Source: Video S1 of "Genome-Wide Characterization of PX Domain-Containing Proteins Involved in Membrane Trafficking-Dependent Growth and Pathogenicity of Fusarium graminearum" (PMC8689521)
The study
The authors list the proteins of F. graminearum that carry a PX domain (a module that binds membrane phosphoinositides), tag each with GFP to see where it sits in the cell, and delete genes to test their roles in growth, development and plant infection. FgBem1, a scaffold protein related to yeast Bem1, is studied in most detail.

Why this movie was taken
It is part of the basic description of where FgBem1 is found in living hyphae. One hyphal tip of a strain expressing FgBem1-GFP (green; full-length protein, native promoter) is filmed; no drug treatment is mentioned. Three stacked panels show the same field: overlay (top, "All"), GFP channel (middle, "FITC") and transmitted light (bottom, "TD"). The methods describe hyphae on complete medium agar viewed with a Nikon A1 confocal microscope. The printed clock runs from 0.172 s to 4 min 59.695 s over 129 frames, so about 2.3 s apart if evenly spaced. Scale bar 10 µm.

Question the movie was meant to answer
Where is FgBem1-GFP in the tip region of a living hypha, and does its distribution change over time?

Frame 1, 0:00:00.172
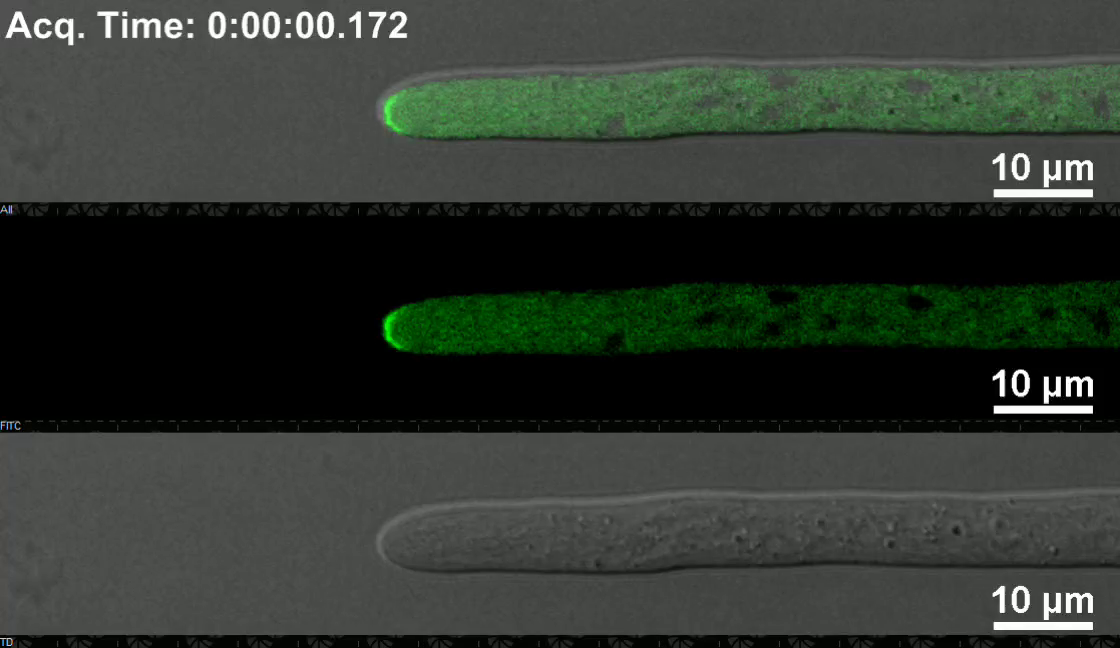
A hypha of *F. graminearum* grows by adding membrane and wall at its apex: in filamentous fungi, secretory vesicles travel forward, gather in the Spitzenkörper and fuse with the apical membrane, while turgor drives the soft tip outward. In yeast, Bem1 holds the GTPase Cdc42 together with its activator Cdc24 and the effector kinase Cla4, a feedback loop that keeps active Cdc42 at one site, and its PX domain helps it bind membrane phosphoinositides. FgBem1 probably does a similar job here, and the movie asks whether it holds its place at the tip over five minutes.

The hypha is already polarized. FgBem1-GFP forms a thin crescent on the apical dome, reaching a little further down one flank, and fades where the dome meets the tube sides, so the protein marks the apical cortex rather than the whole plasma membrane. No separate bright spot sits behind the crescent, where a Spitzenkörper would be. A large dimmer pool fills the cytoplasm, presumably a reserve that can exchange with the cap. Beginning about 20 µm behind the tip, organelles exclude this pool and leave dark gaps, probably vacuoles or nuclei. The smooth, tapered apex suits an elongating hypha, but one frame cannot show growth.

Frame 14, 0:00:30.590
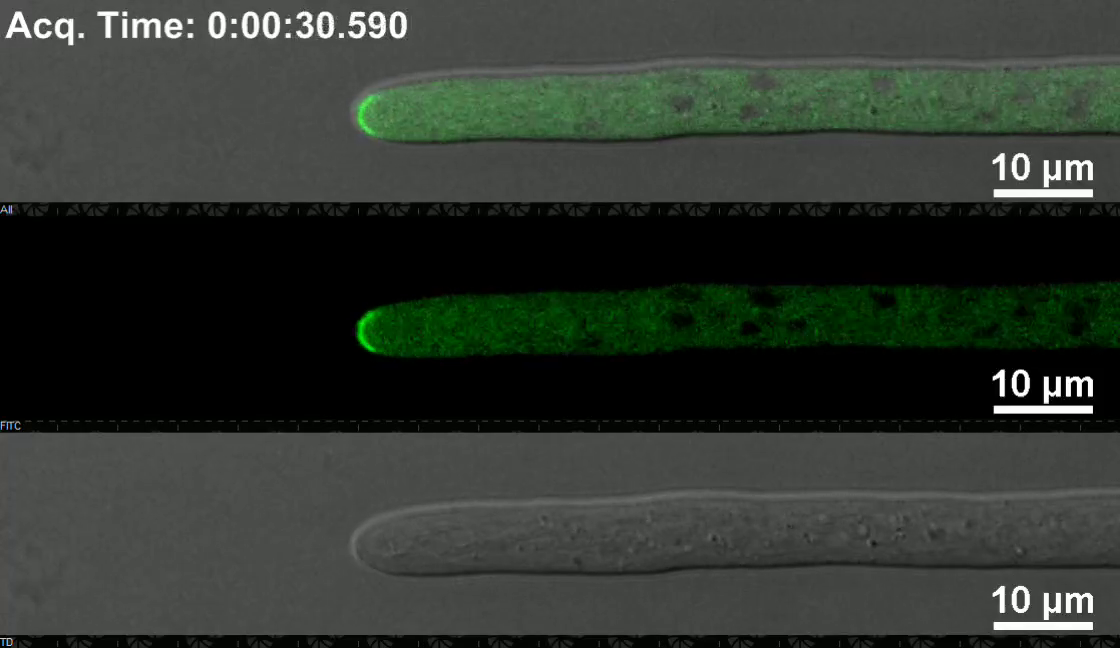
The hypha is elongating, and FgBem1 travels with the growing apex. The tip advances about 2.7 µm in 30 s (roughly 5 to 6 µm/min) at a fairly steady pace, while the bend in the older wall behind it stays put. This is therefore apical extension, not drift of the whole cell.

The FgBem1-GFP crescent stays on the dome throughout, with no obvious pause or break. The apex has moved further than the crescent is deep, yet no bright trail remains on the new flanks. FgBem1 must therefore be retained at or continually re-recruited to the apex, probably by exchange with the cytoplasmic pool and by local feedback with Cdc42, though neither is shown here. The crescent now sits more evenly about the apex, a small change.

The FgBem1-free organelles also move forward by about 2 to 3 µm, roughly keeping pace with the tip. Bulk cytoplasmic flow or motor transport could carry them.

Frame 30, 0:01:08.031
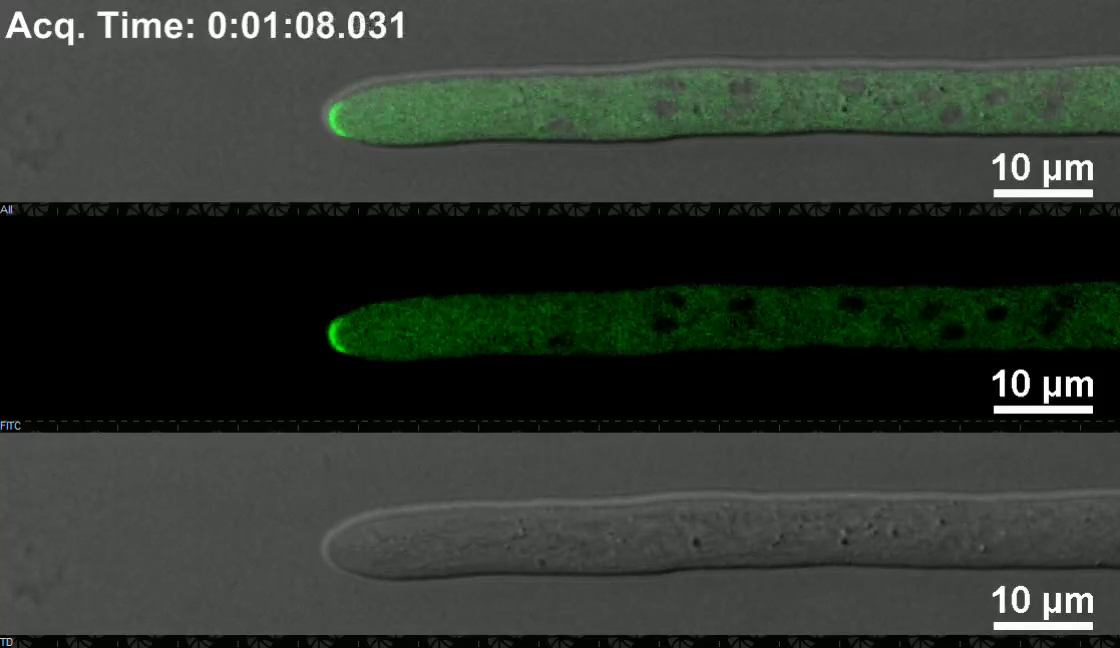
The hypha keeps elongating with FgBem1 still capping its apex. The tip gains about 2.8 µm in 37 s (about 4.5 µm/min), without a clear pause. That is slightly slower than before, though within the error of locating the edge. The crescent thins midway and is bright again by the end, and its extent on either flank varies a little. This could reflect turnover of the cap, but a slight focus change at the curved dome would look similar, so I would not call it pulsing.

Total extension is now well over the depth of the cap, still with no labelled trail, which strengthens the case for a cap continually retained or re-formed at the apex.

Behind it, one FgBem1-free organelle stays about 23 µm from the tip while growing more distinct, probably as it moves into the focal plane. Another, further back, advances only about 1.6 µm and so falls behind. Uniform cytoplasmic flow alone would not produce this difference; motors, tethering or uneven flow might.

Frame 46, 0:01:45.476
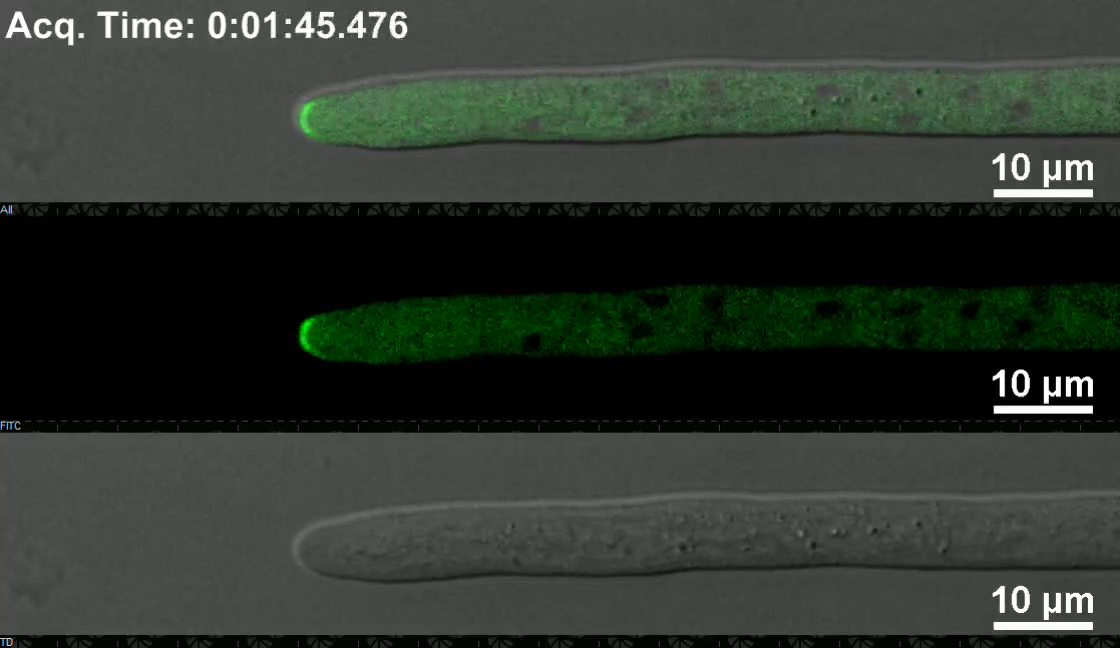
The hypha keeps extending steadily, and FgBem1 keeps capping the advancing apex. The tip gains about 2.9 µm in 37 s (roughly 4.7 µm/min), so the slight slowing noted earlier has not continued. Since the start it has grown more than 8 µm, several cap depths, with no FgBem1-rich membrane left on the flanks. The crescent reaches a little further along the flanks midway and then draws in, a change too small to separate from focus.

The wall just behind the cap continues to widen as the apex moves past, giving a tapered tip rather than a narrow tube. Wall there is probably still yielding to turgor, so FgBem1 marks the most apical part of the expanding zone rather than all of it.

The leading FgBem1-free organelle remains about 23 µm behind the apex, and those further back also advance roughly 2 to 3 µm. This more uniform movement weakens my earlier case for different transport; bulk cytoplasmic flow could account for much of it.

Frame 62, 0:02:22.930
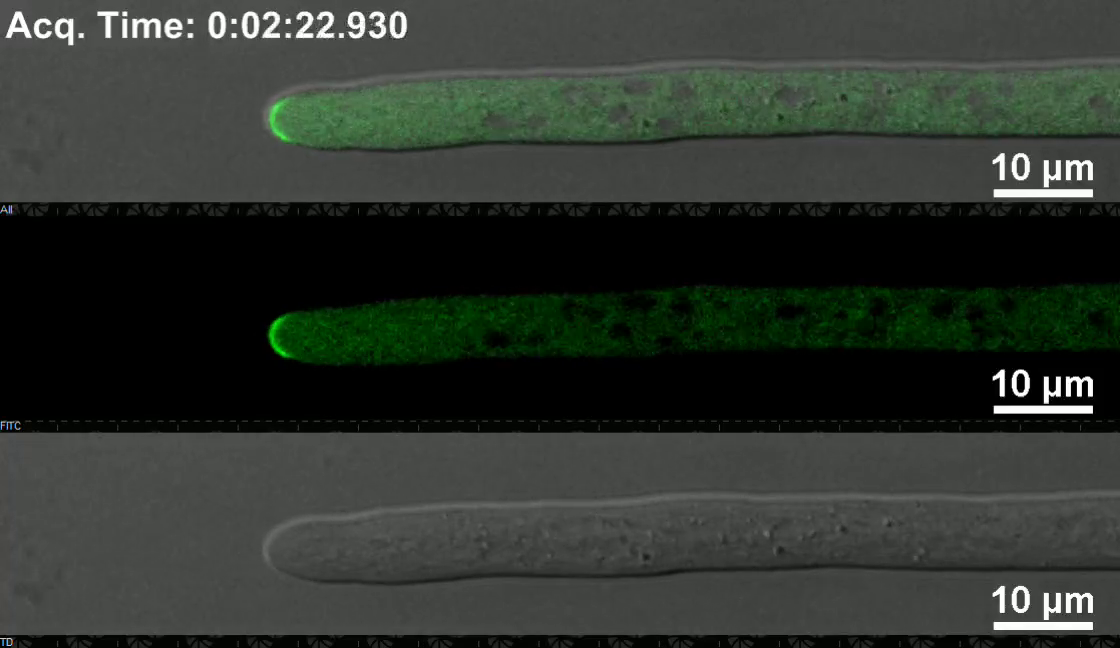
The hypha reshapes its tip without changing pace: the dome that had narrowed now broadens, leaving a shallow waist in the wall behind it. The apex gains about 3 µm in 37 s (roughly 5 µm/min), for a total of some 11.5 µm, and the new flanks again carry no lasting FgBem1 trail.

The widening starts by about 1:57 and shows in transmitted light, where both walls curve inward some 7 µm behind the apex by the end and flare again in front. The waist stays in place as the tip moves on, so wall there has probably set at the smaller width. FgBem1 changes along with the shape: the compact crescent becomes a wider arc reaching further down both flanks and stays that way. It may be spreading over a broader growing surface, which would lay down a wider tube. Whether the cap or the wall changes first cannot be told, and a focal plane nearer the middle of the dome would also lengthen the arc, though it would be less likely to leave a fixed waist. Because extension does not slow, this is not loss of polarity.

The leading FgBem1-free organelle remains about 23 to 24 µm behind the apex and a second appears close behind it, while those further back advance about 2 to 4 µm. Forward cytoplasmic movement thus still broadly matches tip growth, with some local unevenness.

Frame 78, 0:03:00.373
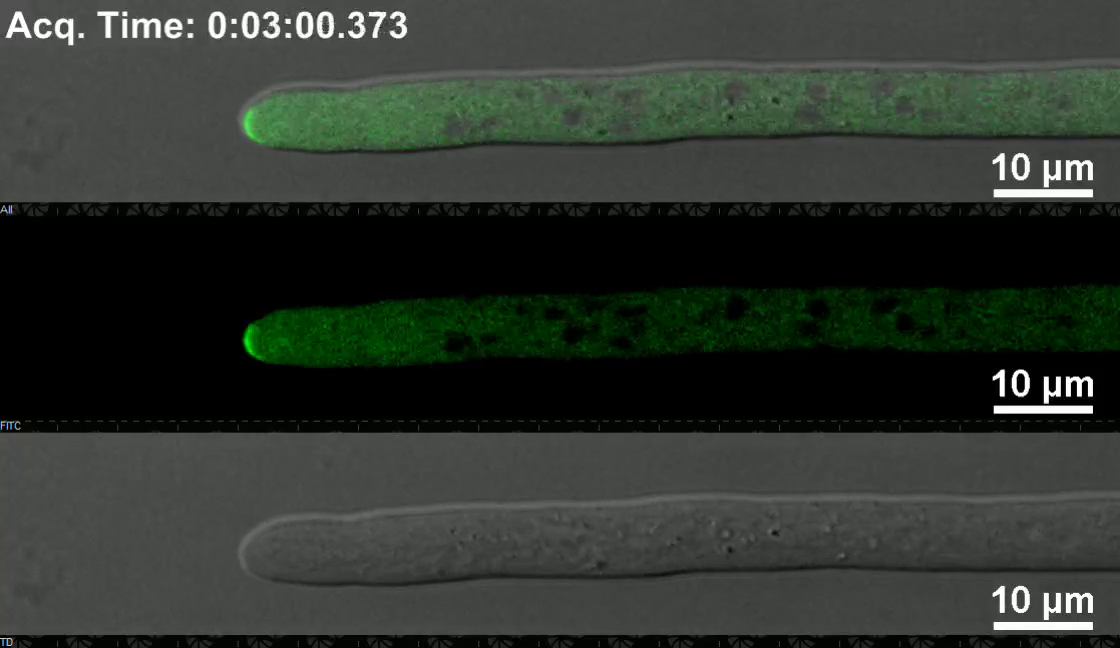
Cytoplasm surges toward the tip and the hypha then almost stops elongating. Growth continues at its earlier pace until about 2:51, then from about 2:53 the apex gains only about 0.1 µm in 7 s; the total for the interval is about 2.5 µm (roughly 4 µm/min on average).

Between about 2:49 and 2:56 the FgBem1-free organelles all lurch forward together: those further back travel some 2.5 µm and the leading one about 1.5 µm, while the apex gains only 0.4 µm. Such simultaneous movement along the whole visible hypha, at roughly 20 µm/min, is best explained by pressure-driven bulk flow rather than motors acting on single organelles, although its source lies out of view. It brings the leading organelle to about 22 µm from the apex. The surge starts as the tip is about to slow, so the two are probably linked, but which causes which is not shown.

FgBem1 stays confined to the apical cortex. The cap contracts from a long arc into a shorter, thicker crescent, mainly by losing its upper-flank arm, while the dome remains blunt, which weakens my earlier idea that a wider arc goes with a broader growing surface. FgBem1-GFP in the cytoplasm behind the dome brightens by about a fifth after the surge, but not further back; displaced cytoplasm could do this, as could the tip tilting into focus.

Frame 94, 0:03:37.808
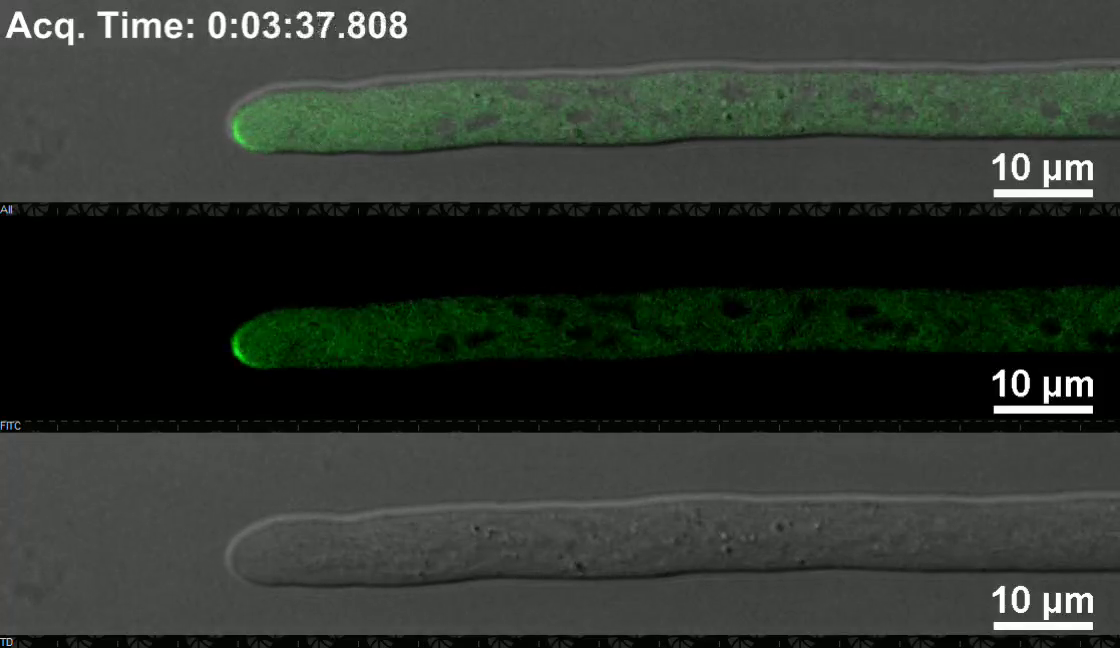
The hypha stays almost stalled at first and then slowly re-accelerates, and FgBem1 shrinks to a small, faint cap while it does so. The apex gains only about 1.2 µm in 37 s (roughly 2 µm/min): barely 0.4 µm in the first half, then about twice that as speed climbs to some 3 to 4 µm/min by the end.

The cap weakens from about 3:03, some ten seconds after the tip slowed, to roughly half its earlier strength, and by about 3:17 covers the shortest arc so far. It partly refills as growth picks up and reaches down the lower flank by the end. This order suggests that FgBem1 at the apex falls as a consequence of slower growth, perhaps through reduced delivery or weaker Cdc42 feedback, rather than causing it. Focus could contribute, and the cap faded similarly near 0:45 to 1:05 without any slowing, so cap strength alone does not set growth rate. Polarity is never lost. Vesicle supply or fusion, wall yielding or turgor probably limits extension here.

While extension lags, the flanks keep yielding: the tube about 2 µm behind the apex swells by over 1 µm in width, so the dome fills out sideways.

The surge of cytoplasm has ended. The leading FgBem1-free organelle creeps forward about 1.3 µm, staying some 22 µm from the apex, but several further back stand still or slip back by up to about 0.7 µm, as if the surge partly relaxes.

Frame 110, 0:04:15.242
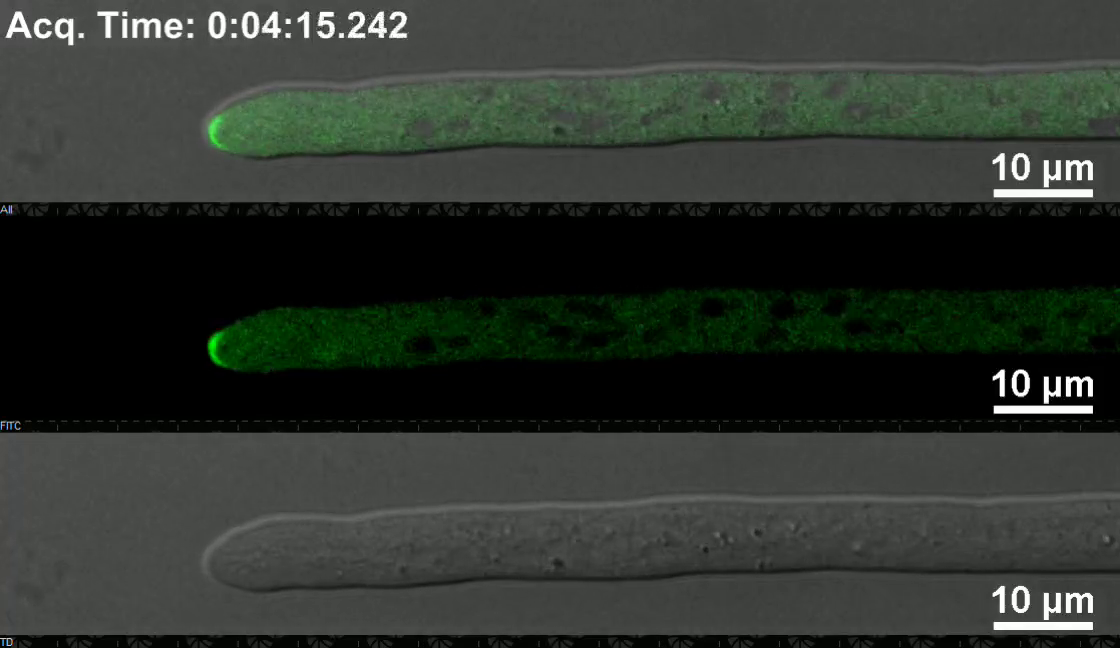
The hypha regains most of its speed, and its blunt dome gives way to a narrower tip. The apex gains about 2.4 µm at a steady pace (roughly 4 µm/min, about double the slow phase and close to the earlier rate). The slowing was therefore a temporary dip rather than the onset of arrest; one dip and recovery does not establish pulsing.

FgBem1 withdraws from the lower flank by about 3:56, then brightens to a compact crescent at about 4:10 to 4:15, when the cap is again as strong as before the dip. Growth had already returned to nearly 4 µm/min by about 3:45, so the stronger cap follows the recovery and cannot have started it. Renewed vesicle delivery and Cdc42 feedback may rebuild the cap once growth resumes, although focus could add to the brightness.

The narrower tip grows out from broader shoulders, slightly toward the flank the cap had reached down, much as the dome was narrow near 1:45. The smaller crescent now sits on a smaller dome, so exocytosis is probably focused on a smaller patch of wall. Meanwhile the shoulders still widen by about 1 µm, so wall there has not yet set.

The FgBem1-free organelles advance about 2 to 3 µm, the leading one staying 22 µm behind the apex, so forward cytoplasmic movement recovers alongside extension.

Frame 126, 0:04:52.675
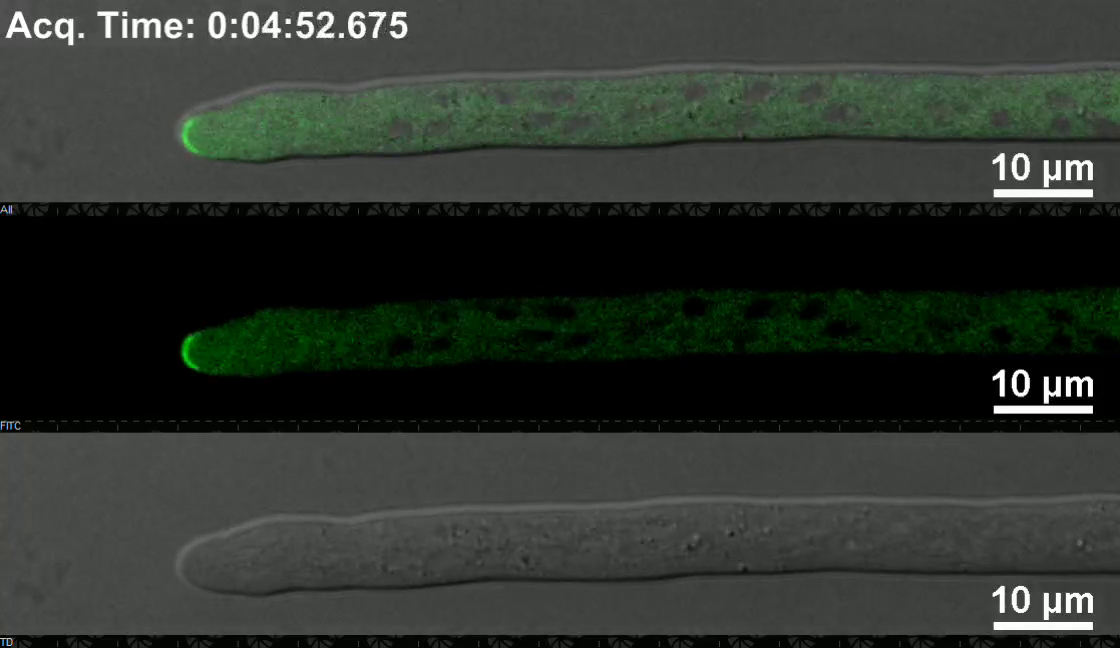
The hypha sustains its recovered growth, with FgBem1 still capping the apex. The tip gains about 2.7 µm at a fairly even pace (roughly 4.3 µm/min), close to its rate before the dip.

The narrower tip extends further from broad shoulders that hold their place as the apex moves away. Their widening slows, from about 7.0 to 7.4 µm across, reaching the width of the older tube, so wall there is probably stiffening. They lie just behind where the apex stalled, and sideways yielding during the slow phase helped to form them. The stall is not needed for such a shape, however: the earlier waist and swelling began to form at steady speed, so tip width and growth rate can vary separately.

The compact FgBem1 crescent becomes dimmer and patchier near 4:22, then forms a more even arc around the small dome by about 4:34. Extension does not change with it, so again cap strength does not by itself set growth rate; cortical exchange or focus could explain the change.

The FgBem1-free organelles advance about 2 to 3 µm, nearly matching the tip, so forward cytoplasmic movement and extension remain broadly coupled.

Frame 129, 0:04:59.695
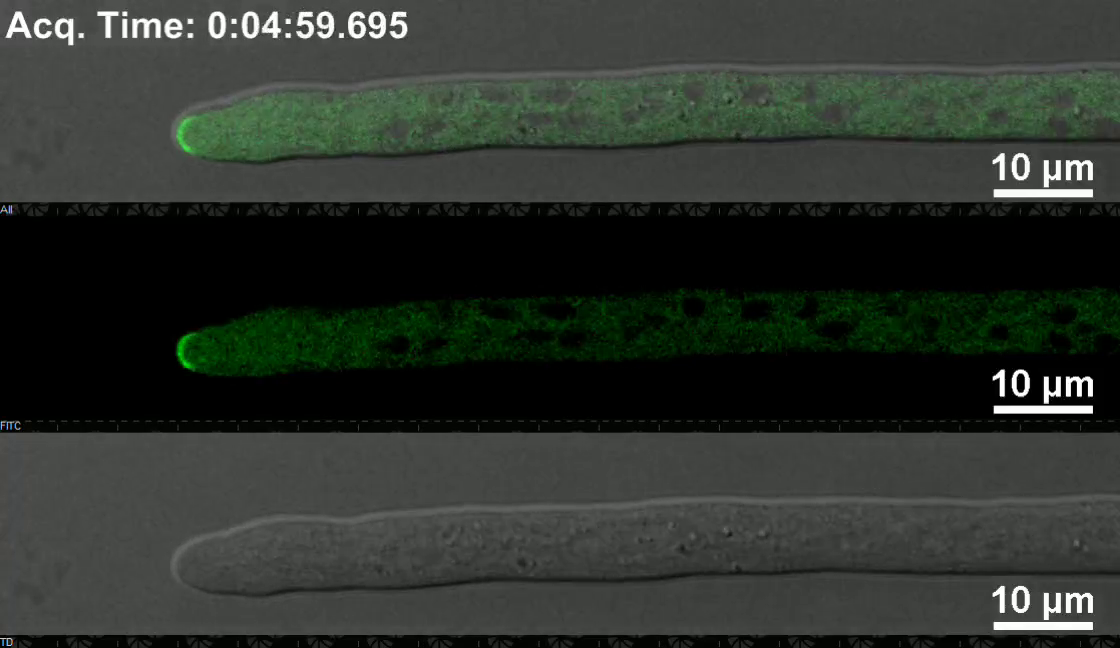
The hypha is still elongating as the movie ends, with FgBem1 at its apex. The tip gains about 0.45 µm in 7 s, consistent with the recovered rate of roughly 4 µm/min, though such a short step is measured poorly. The shoulders hold their place and the leading FgBem1-free organelles creep forward slightly.

The FgBem1 arc remains wrapped round the small dome. Cytoplasm just inside it is less bright than half a minute earlier, but still no dimmer than cytoplasm further back, so the movie gives no real sign of a vesicle cluster that excludes FgBem1.

Over five minutes the hypha has grown about 21 µm, and FgBem1 has stayed on the apical cortex through steady growth, a near-stall and recovery, leaving no lasting trail. Its location is therefore stable, while the cap's strength and extent vary about twofold, sometimes with growth rate and sometimes without. This fits a continually renewed polarity scaffold, but the movie shows neither Cdc42 nor exchange of FgBem1 directly, nor whether growth requires it.

